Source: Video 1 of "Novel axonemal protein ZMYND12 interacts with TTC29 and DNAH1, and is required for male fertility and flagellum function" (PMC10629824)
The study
The authors look for genes behind male infertility with abnormal sperm flagella. They study one candidate, ZMYND12, through its counterpart TbTAX-1 in the single-celled flagellated parasite Trypanosoma brucei, using inducible RNAi to lower TbTAX-1 and testing how cells behave.

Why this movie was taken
It is the wild-type reference (label "TbWT" in the frames) for a companion movie of TbTAX-1 RNAi cells. The cells are live procyclic-form T. brucei, washed in PBS, with no RNAi. Imaging is phase contrast with a ×40 lens (NA 1.3); there is no fluorescent marker, so grey levels are only optical contrast. Single panel, one field, with black borders at the sides. The methods describe a 28 s recording and cell positions plotted every 0.28 s, and mention "speed x8"; how this maps onto the frames of this file is unsure, and no clock is printed. Scale bar 20 µm.

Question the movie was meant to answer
How do individual wild-type cells behave over time in this assay: do they change position or shape, and if so how?

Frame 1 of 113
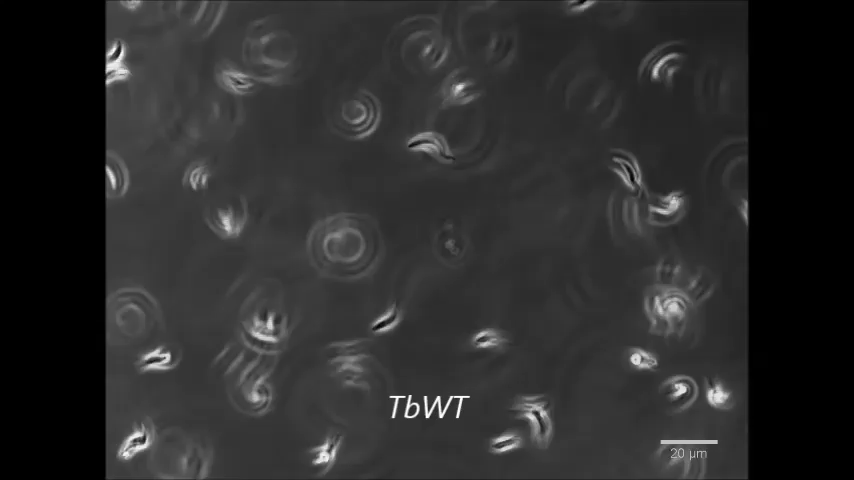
These procyclic *Trypanosoma brucei* cells are each built around a single flagellum, which other work shows leaves the flagellar pocket near the posterior end and runs along the body, attached to it, to the anterior tip. Its 9+2 axoneme, driven by dyneins and flanked by the paraflagellar rod, normally sends bends from tip to base. These bends pull the cell forward with the flagellar tip leading, while the microtubule corset under the membrane bends elastically and keeps the cell slender. Base-to-tip beats can interrupt this and reorient the cell. The movie sets the wild-type standard, with TbTAX-1 intact, for judging whether its loss impairs swimming.

The cells are now dispersed through the depth of the fluid: a few are sharply resolved, while many appear as ring patterns because they lie out of focus, so those rings do not mean the cells are round. The clearest cell, near the centre, is about 17 µm long and held in a shallow S, as expected if flagellar bending is deforming the body, though a static curve would look the same. Cells point in many directions, with no shared alignment. The flagellum itself is not separable from the body here, and one frame cannot show who is beating, swimming or merely drifting.

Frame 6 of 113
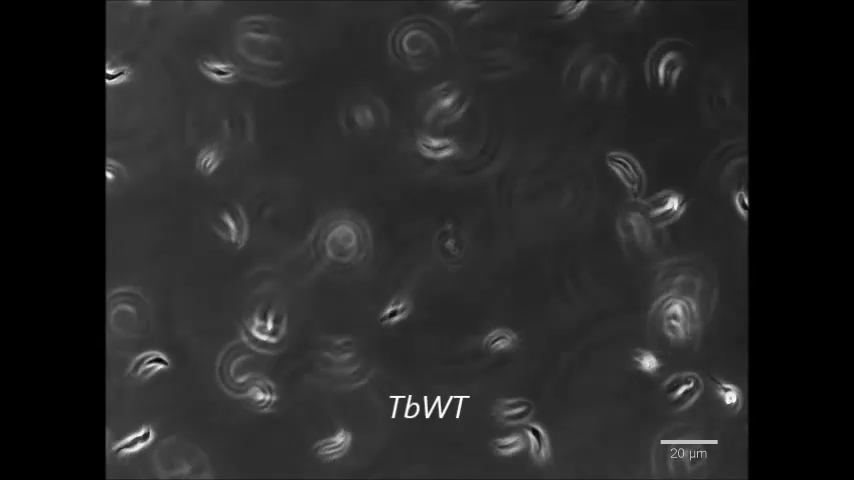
The cells are actively bending and turning, which shows their flagella are beating, and some already make steady headway, though less than a body length in this short step. The cell that was S-shaped passes through a straighter form into a shallow arc while shifting about 4 µm, so its earlier curve was a transient bend, not a fixed shape. A slender cell below it swings nearly upright and then tilts back, yet advances about 5 µm. Right of the label, a pale cell gains about 5 µm and an arched one about 7 µm in the opposite direction. Neighbours bend and shift independently, which argues against bulk flow; thermal motion is unlikely to bend the stiff microtubule corset this much. Probably dynein-driven axonemal bends are transmitted to the body through the flagellar attachment.

At the lower right, a compact, bright cell comes to show a thin dark process, probably its flagellated anterior end turning into the focal plane. Several other cells change their ring patterns, consistent with tilting or moving in depth. Individual beats are not resolved, so wave direction cannot be read, and five frames are too few to judge how long a run lasts.

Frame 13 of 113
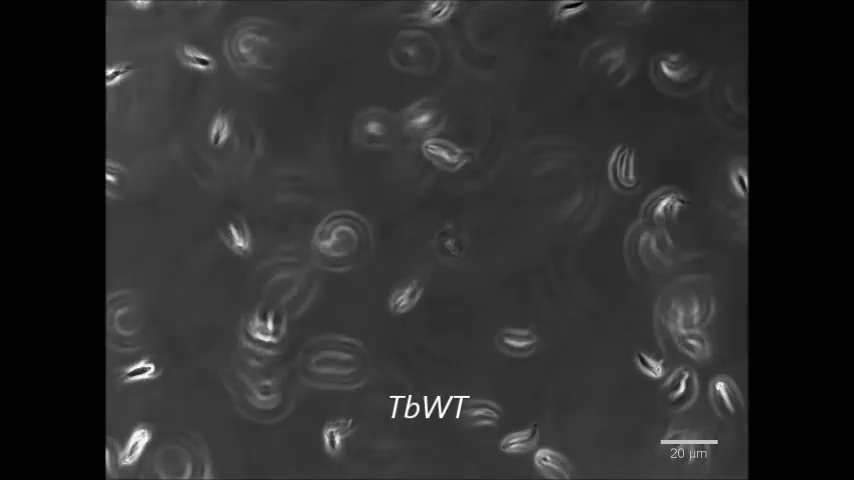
Several cells are already running on steady courses while others mostly reorient. Near the bottom, two neighbours separate steadily, each moving about 10 µm in a different direction. A cell at upper left also advances about 9 µm. A small compact object near the centre stays put, which excludes stage drift, and the divergent paths exclude a common flow, so the travel is probably flagellar thrust. Sustained travel suggests tip-to-base waves dominate in these cells, although individual waves remain unresolved.

The slender cell below the centre rocks repeatedly yet gains about 5 µm on the course it held before, about as fast as the pale cell right of the label. Rocking is therefore compatible with swimming; forward-swimming procyclic cells are known to rotate about their long axis as they beat tip-to-base (PMC6737910), and a rolling curved body would look like this. Two compact, bright cells at lower right open into elongated bodies almost in place. They were probably viewed end-on and have tilted into the focal plane. Just above them, a straightened cell curls again and shows a thin, hooked end, probably its flagellated anterior tip. One trident-like form at lower left barely changes; it may be stuck or weakly beating.

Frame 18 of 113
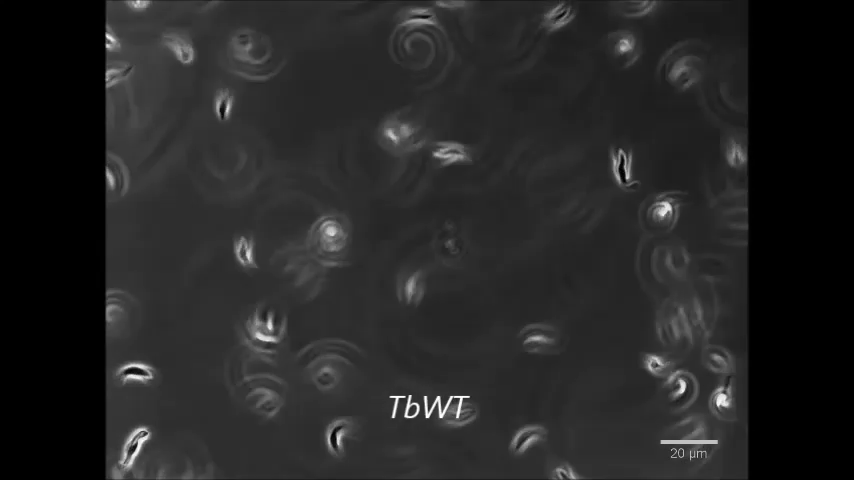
The flagella keep several cells travelling on steady courses, while others reshape or turn nearly on the spot. The pale cell right of the label gains about 7 µm, while the cell beside the label moves about 9 µm the opposite way. The slender cell below the centre still rocks but adds about 5 µm on its established course, so its rocking accompanies swimming and probably reflects rolling. The opposed directions again point to self-propulsion.

Elsewhere the bodies flex nearly on the spot. At right, an arched cell straightens and exposes a thin hooked end, probably its flagellated anterior tip. At lower left, an oblique cell bows into an arc, showing active bending with little travel. Bending that does not propel could reflect alternating wave directions or adhesion, which these frames cannot distinguish.

At mid-left, a slender cell shrinks to a bright spot and then lengthens again while shifting about 5 µm. It probably pitched through the focal plane rather than contracting, since the microtubule corset resists rapid shortening.

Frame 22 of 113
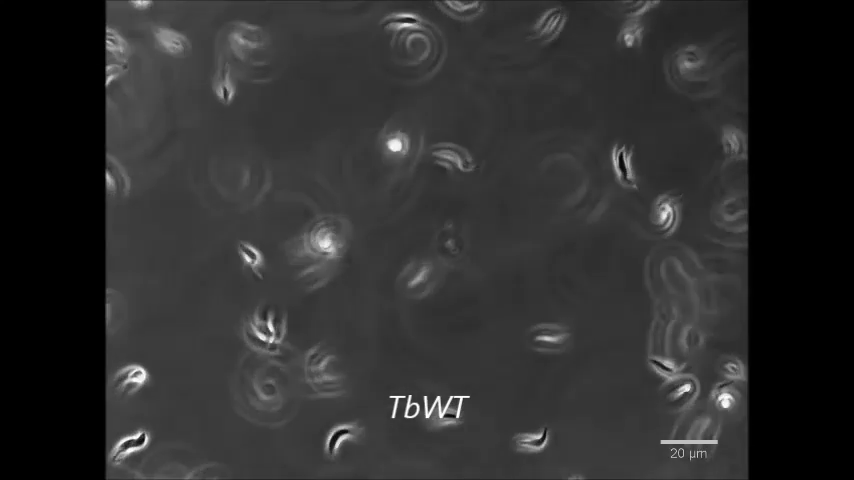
The swimmers hold their speed, while another cell flips its bend almost on the spot. The pale cell right of the label gains about 4 µm more, the slender cell below centre about 5 µm and the upper-left cell about 5 µm in another direction, all at roughly their earlier rate per frame.

Right of the label, near the bottom, an arched cell flattens and then curls its right end the opposite way into a J. Alternating dynein activity on opposite sides of the axoneme would change the sign of curvature like this, and elastic recoil alone would stop near straight. However, trypanosomes also roll about their long axis, and half a roll would flip a curved outline too. At lower left, the oblique cell swings flatter and takes on an S shape, so more than one bend can occupy the body.

Cells also pitch in depth. The diffuse cell above centre condenses into a bright round spot, probably as it turns end-on, while the slender mid-left cell shortens and reopens with a thin end, probably its flagellated tip. Wave direction remains unresolved.

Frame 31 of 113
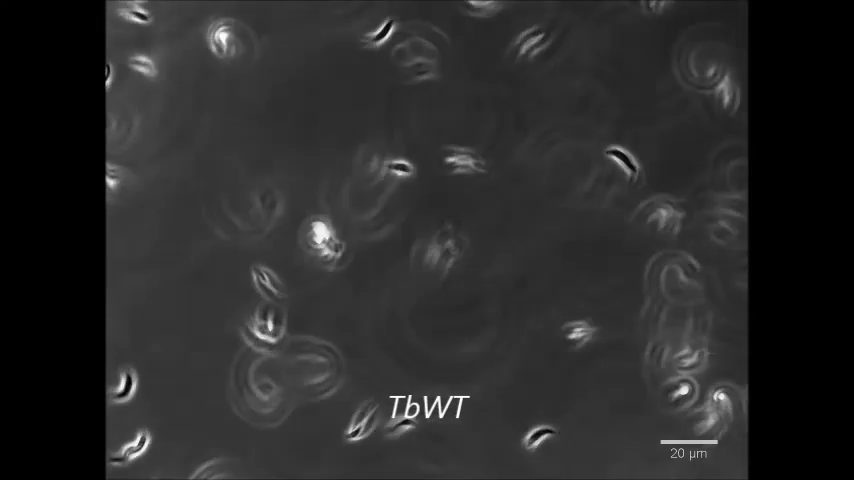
Several cells swim persistently across this longer interval. The pale cell right of the label gains another 10 µm along its established course at the same rate as before, while the cell beside the label goes about 15 µm the other way. At upper left, two neighbours pass in roughly opposite directions, each covering about 15 µm, and a cell near the right edge climbs about 18 µm. Such steady, divergent paths fit sustained flagellar thrust, probably from mainly tip-to-base waves, though the waves remain unresolved. The slender cell below centre also keeps its course but fades as it passes the compact object, probably leaving the focal plane.

Other cells beat without getting far. The J-shaped cell near the bottom flips back into an arch while shifting only about 3 µm, by active bending, a half-roll or both. The upright cell at right bows into an arc almost in place.

The bright spot above centre spreads, condenses again, then opens into a short dark body, which supports pitching through the focal plane rather than rounding up.

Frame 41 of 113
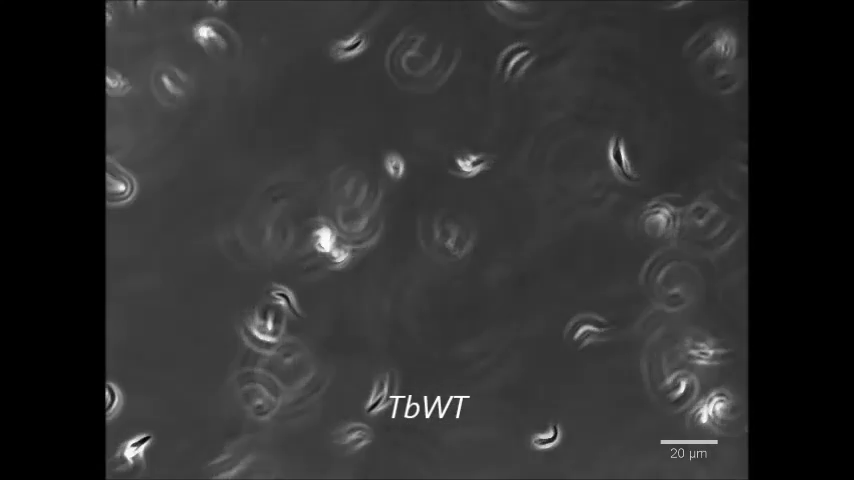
A wild-type cell now interrupts its own run: the pale cell right of the label, which had held a straight course, nearly stops. It gains only about 2–3 µm in these ten frames, against about 10 µm in the previous nine, as its body draws into a horseshoe and then a hooked arch. Occasional pauses with tumbling are known to interrupt persistent swimming in wild-type trypanosomes, attributed to a switch to base-to-tip beating (PMC9536576); that may be happening here, but wave direction is not resolved.

Others keep swimming. Beside the label, two cells cross paths, one covering about 18 µm and the other about 10 µm on a different course. At upper left, another pale cell advances about 12 µm, and a cell left of top centre covers a similar distance in another direction.

The arched cell near the bottom straightens and curls into a J again, shifting about 5 µm. The upright cell at right passes through a short, paired outline and emerges with opposite curvature; active bending or half a roll would both do this. The cell above centre condenses to a bright spot and begins to reopen, again fitting an end-on pitch.

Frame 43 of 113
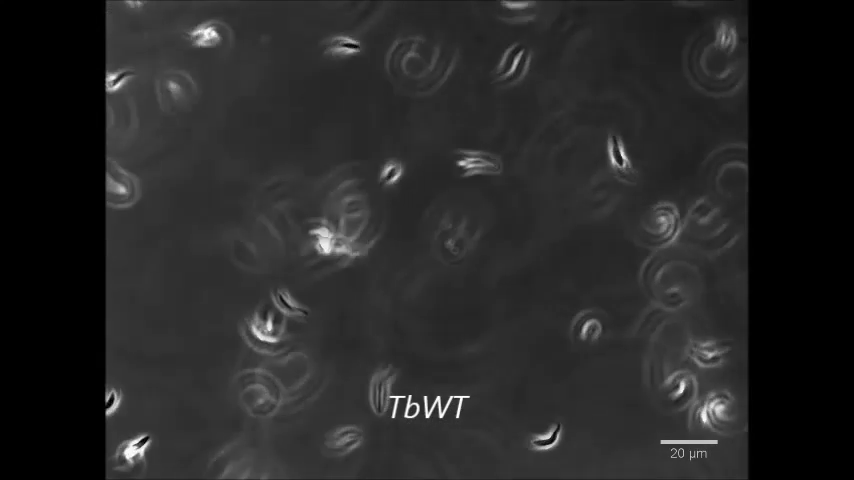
The flagella keep reshaping and turning the cells over this short step, with little net travel; most cells shift by no more than about 3 µm. At lower left, the slender cell beside the trident-like form passes from a downward hook through a nearly straight form to the opposite curvature, with a thin, probably flagellated, end projecting. Active bending or a half-roll would both give this. If the 28 s recording spans these 113 frames, several beats probably pass between frames, since procyclic beating is reported at roughly 10–20 per second (PMC9536576, PMC6737910). The straight form therefore need not be a stage of one stroke.

The cell above centre opens from its bright spot into an elongated, striped outline, completing an end-on pitch. At right, the swimmer that recently stopped tightens from an arch into a short horseshoe, by bending more tightly or tilting; it has moved only about 1 µm. The J-shaped cell near the bottom opens slightly in place.

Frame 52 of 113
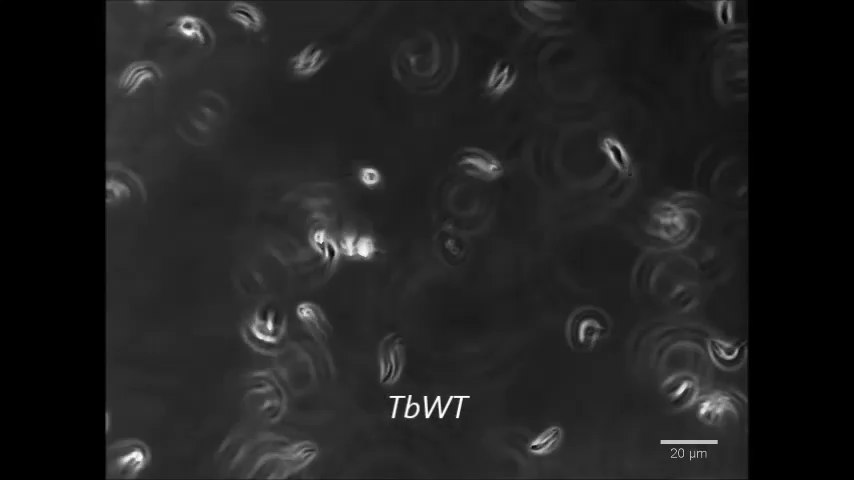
The swimmers keep their courses while other flagella work hard without moving their cells. The pale cell left of the label covers about 17 µm in fairly regular steps, an upper-left pale cell about 14 µm on a different course, and the cell at the label about 11 µm upward. If 28 s spans the file, the fastest averages roughly 7–8 µm/s. That lies between the net velocity (about 5 µm/s) and the path speed (about 20 µm/s) reported for procyclic cells (PMC9536576), so sustained tip-to-base beating is a reasonable guess.

The small cell left of centre flickers between a ring and a short oval while shifting about 8 µm. Its axis probably lies nearly along the light path, and rocking or rolling repeatedly tips it off end-on.

At right, the former swimmer remains paused as a horseshoe that opens, closes and hooks again, shifting only about 1–2 µm in nine frames. Because it ran freely before, permanent adhesion is unlikely. In tumbling procyclic cells, the distal flagellum reverses its beat while the proximal half locks the body in a curve (PMC6737910), and this posture with a restless thin end would fit, though the waves are not visible. The J-shaped cell near the bottom also flexes almost in place.

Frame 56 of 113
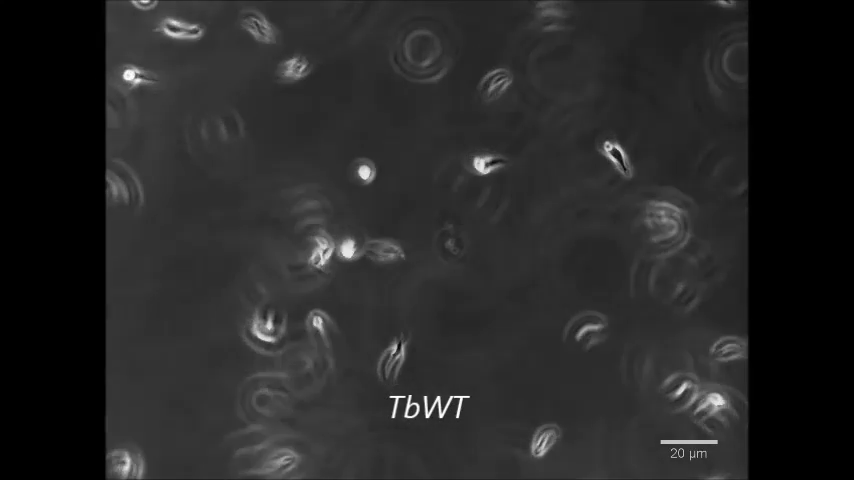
Flagellar beating keeps tipping these cells through the focal plane, while a few turn it into travel. At mid-left, a bright overlapping pair resolves into two cells: one stays put as a bright spot, probably nearly end-on, while its neighbour lengthens and draws away by about 7 µm, a thin end pointing outward. That end is probably the flagellated anterior tip leading, but lengthening by tilting could account for part of the shift. Near the top left, two cells gain about 5–6 µm each on converging courses, as self-propelled cells would.

Above the label, a cell kinks its upper end sideways and brings it into sharp focus without advancing, so bending can be concentrated near one end, probably the tip, where propulsive waves normally start. The paused horseshoe cell at right opens into a shallow arc, still almost in place. The small cell left of centre passes from ring to short oval to bright spot, again fitting rocking about an end-on posture. The trident-like form beside the hooked cell at lower left hardly changes shape, so it may not be beating.

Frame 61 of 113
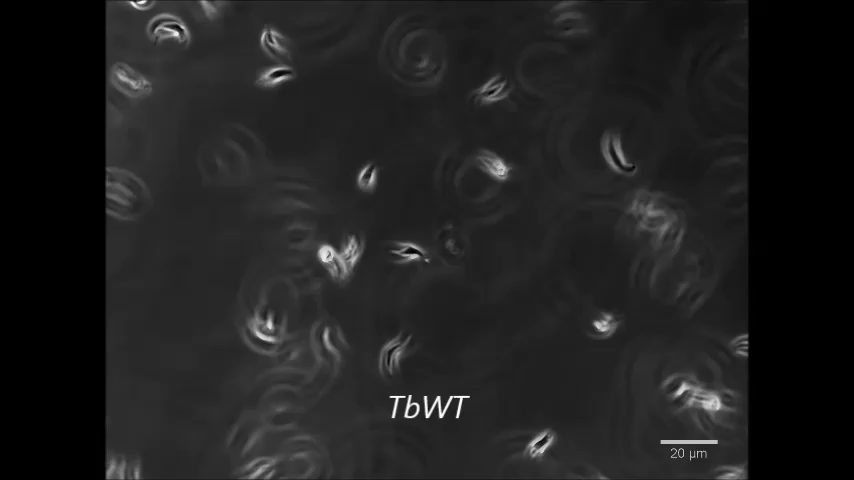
Flagellar beating is still producing both directed swimming and flexing on the spot, and the paused swimmer at right now sets off again. Its horseshoe has opened and it gains about 6 µm on nearly its old course, so its stop was a pause, not lasting damage or attachment. The mid-left cell that drew away from its neighbour continues about 7–8 µm on the same course, with its thin end leading. It stays elongated throughout, so the travel was not just an effect of tilting, and the thin end is probably the flagellated anterior tip. Near the top left, two cells advance about 5–8 µm each on converging paths, which bulk flow would not produce.

The two cells left behind at mid-left swap appearances: the bright spot lengthens while its partner becomes round, and their images join in a V. They probably tip independently; touching is possible, but overlap in depth would look similar. The small cell left of centre passes from spot to comma, back to spot, then to oval, again fitting rocking about end-on.

The upright cell at upper right bends into a J with a sharp hook at its lower end, almost in place. Bending strongest at one end fits waves starting at the tip, but their direction remains unresolved.

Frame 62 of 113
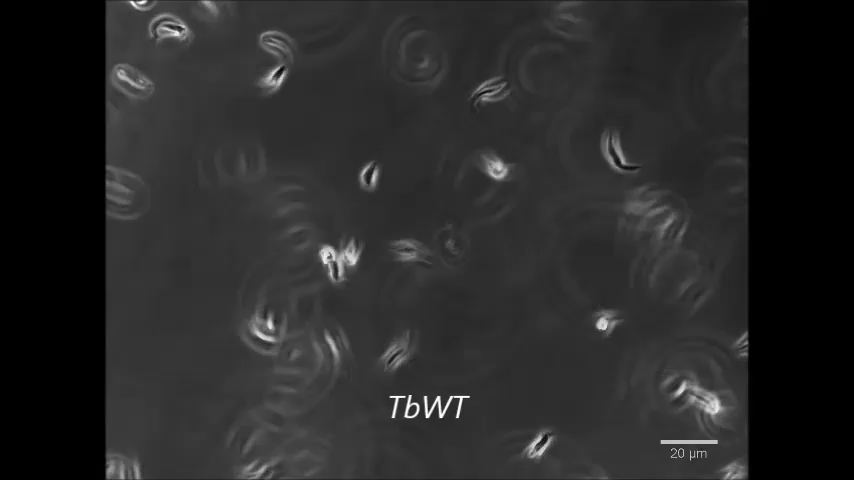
The flagella deform and tilt these cells within a single frame, while hardly any cell shifts more than about 2 µm. Shape therefore changes much faster than position, as expected when each beat bends the whole body but yields only a small net step. If 28 s spans the file, one step is about 0.25 s, enough for more than one beat, so consecutive outlines need not belong to one stroke.

Near the top left, the upper of two neighbours goes from a compact form to an open arch while the lower one swings steeper; their ends now nearly meet, though contact cannot be confirmed. At upper right, the J-shaped cell's hooked lower end opens into a longer, thin, probably flagellated end, while the rest of the body holds its course, again placing the bending near one end.

At right, the horseshoe cell condenses into a bright spot with a faint flared extension, probably by tipping end-on rather than rounding up.

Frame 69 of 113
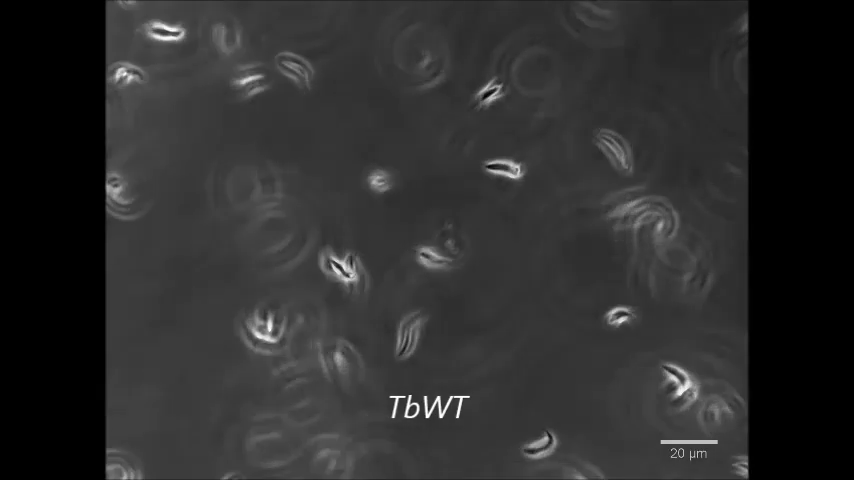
The flagella are still carrying some cells along steady courses while tipping others almost in place. Near the top left, the two neighbours whose ends nearly met now separate, one covering about 11 µm and the other about 9 µm on a different course, so they were passing rather than held together. The cell leaving the mid-left group advances another 8 µm. At right, the swimmer that had paused as a horseshoe opens, condenses and reopens while gaining about 5 µm along its earlier direction, so it tips or rolls as it travels.

The two cells left behind at mid-left stay overlapped through repeated changes of outline, from V to U and back. They were separate cells about 10 µm apart shortly before, so late division does not explain the pair; brief contact and crossing at different depths would look alike.

The spot above centre opens through a hook into a slender body, while the small cell left of centre blurs, probably leaving the focal plane.

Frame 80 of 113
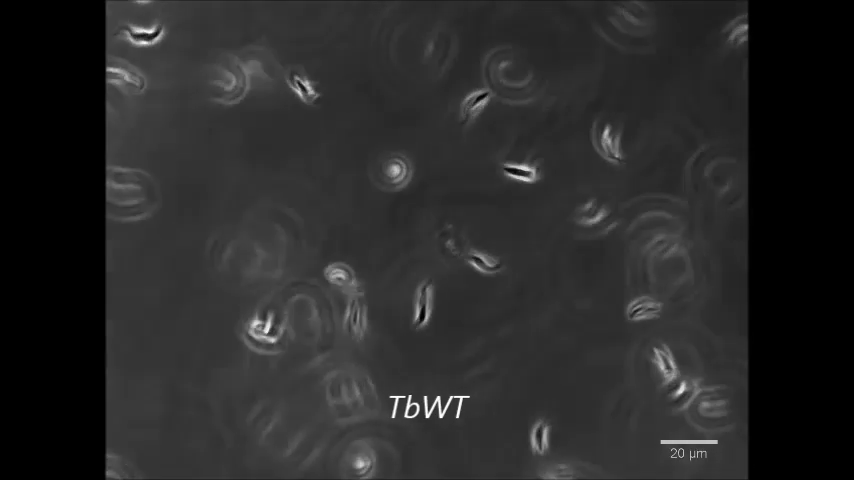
Flagellar thrust carries the cell leaving the mid-left group about 18 µm further, past a compact object near the centre. If 28 s spans the file, that is nearly 7 µm/s, so its run continues undiminished. Its outline flips between straight, arched and S forms from frame to frame while the course holds, as beating and rolling during forward swimming would give. The slender cell below it flexes just as strongly yet gains about 10 µm, showing again that bending and travel occur together. At top left, a cell shows a thin, curved leading end, probably its flagellated tip, as it advances about 8 µm. At right, the cell that had paused gains another 9 µm.

Of the two overlapped cells at mid-left, one slides away by more than 10 µm while the other becomes ringed in place, so they were not held together.

The arched cell near the bottom turns upright while shifting only a few micrometres, probably pivoting or rolling. The small cell left of centre passes from hook to ringed spot, again fitting end-on rocking. At lower left, the trident-like cell or pair barely changes, so it may be stuck or scarcely beating.

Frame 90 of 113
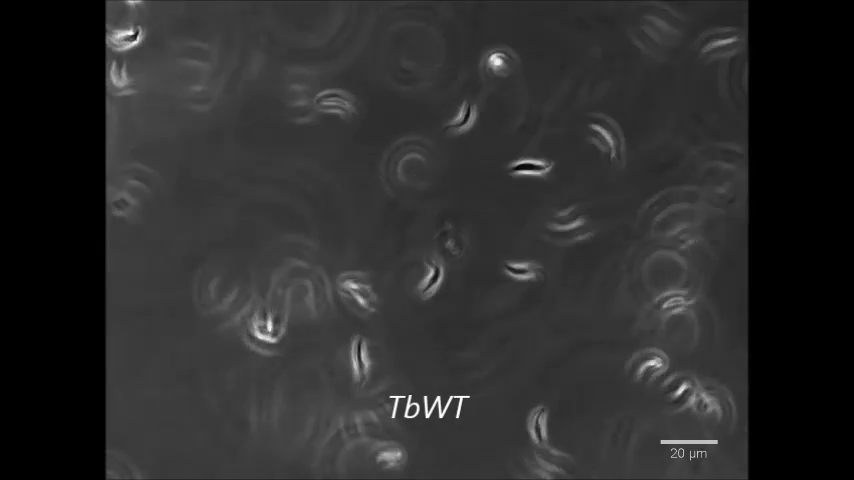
Flagellar thrust remains steady in the swimmers. The cell that left the mid-left group covers another 14 µm, or about 6 µm/s if 28 s spans the file, and the cell at right that had paused gains about 12 µm, as fast as before its stop. The former neighbours at mid-left now part too: the lower one travels about 14 µm away, coming into focus, and the one that was ringed opens into an elongated body and shifts about 7–8 µm. Their separation fits a passing encounter.

Right of top centre, a straight cell folds one end back into a hook, then straightens again while shifting only about 3 µm. The microtubule corset evidently tolerates strong local bending and recovers, probably through its elasticity together with renewed axonemal bending.

The small round cell above centre fades into broad rings, probably moving out of focus, while a ringed cell near the top condenses into a bright spot. Swimming is therefore also in depth, so in-plane paths underestimate travel. The trident-like form at lower left still barely changes.

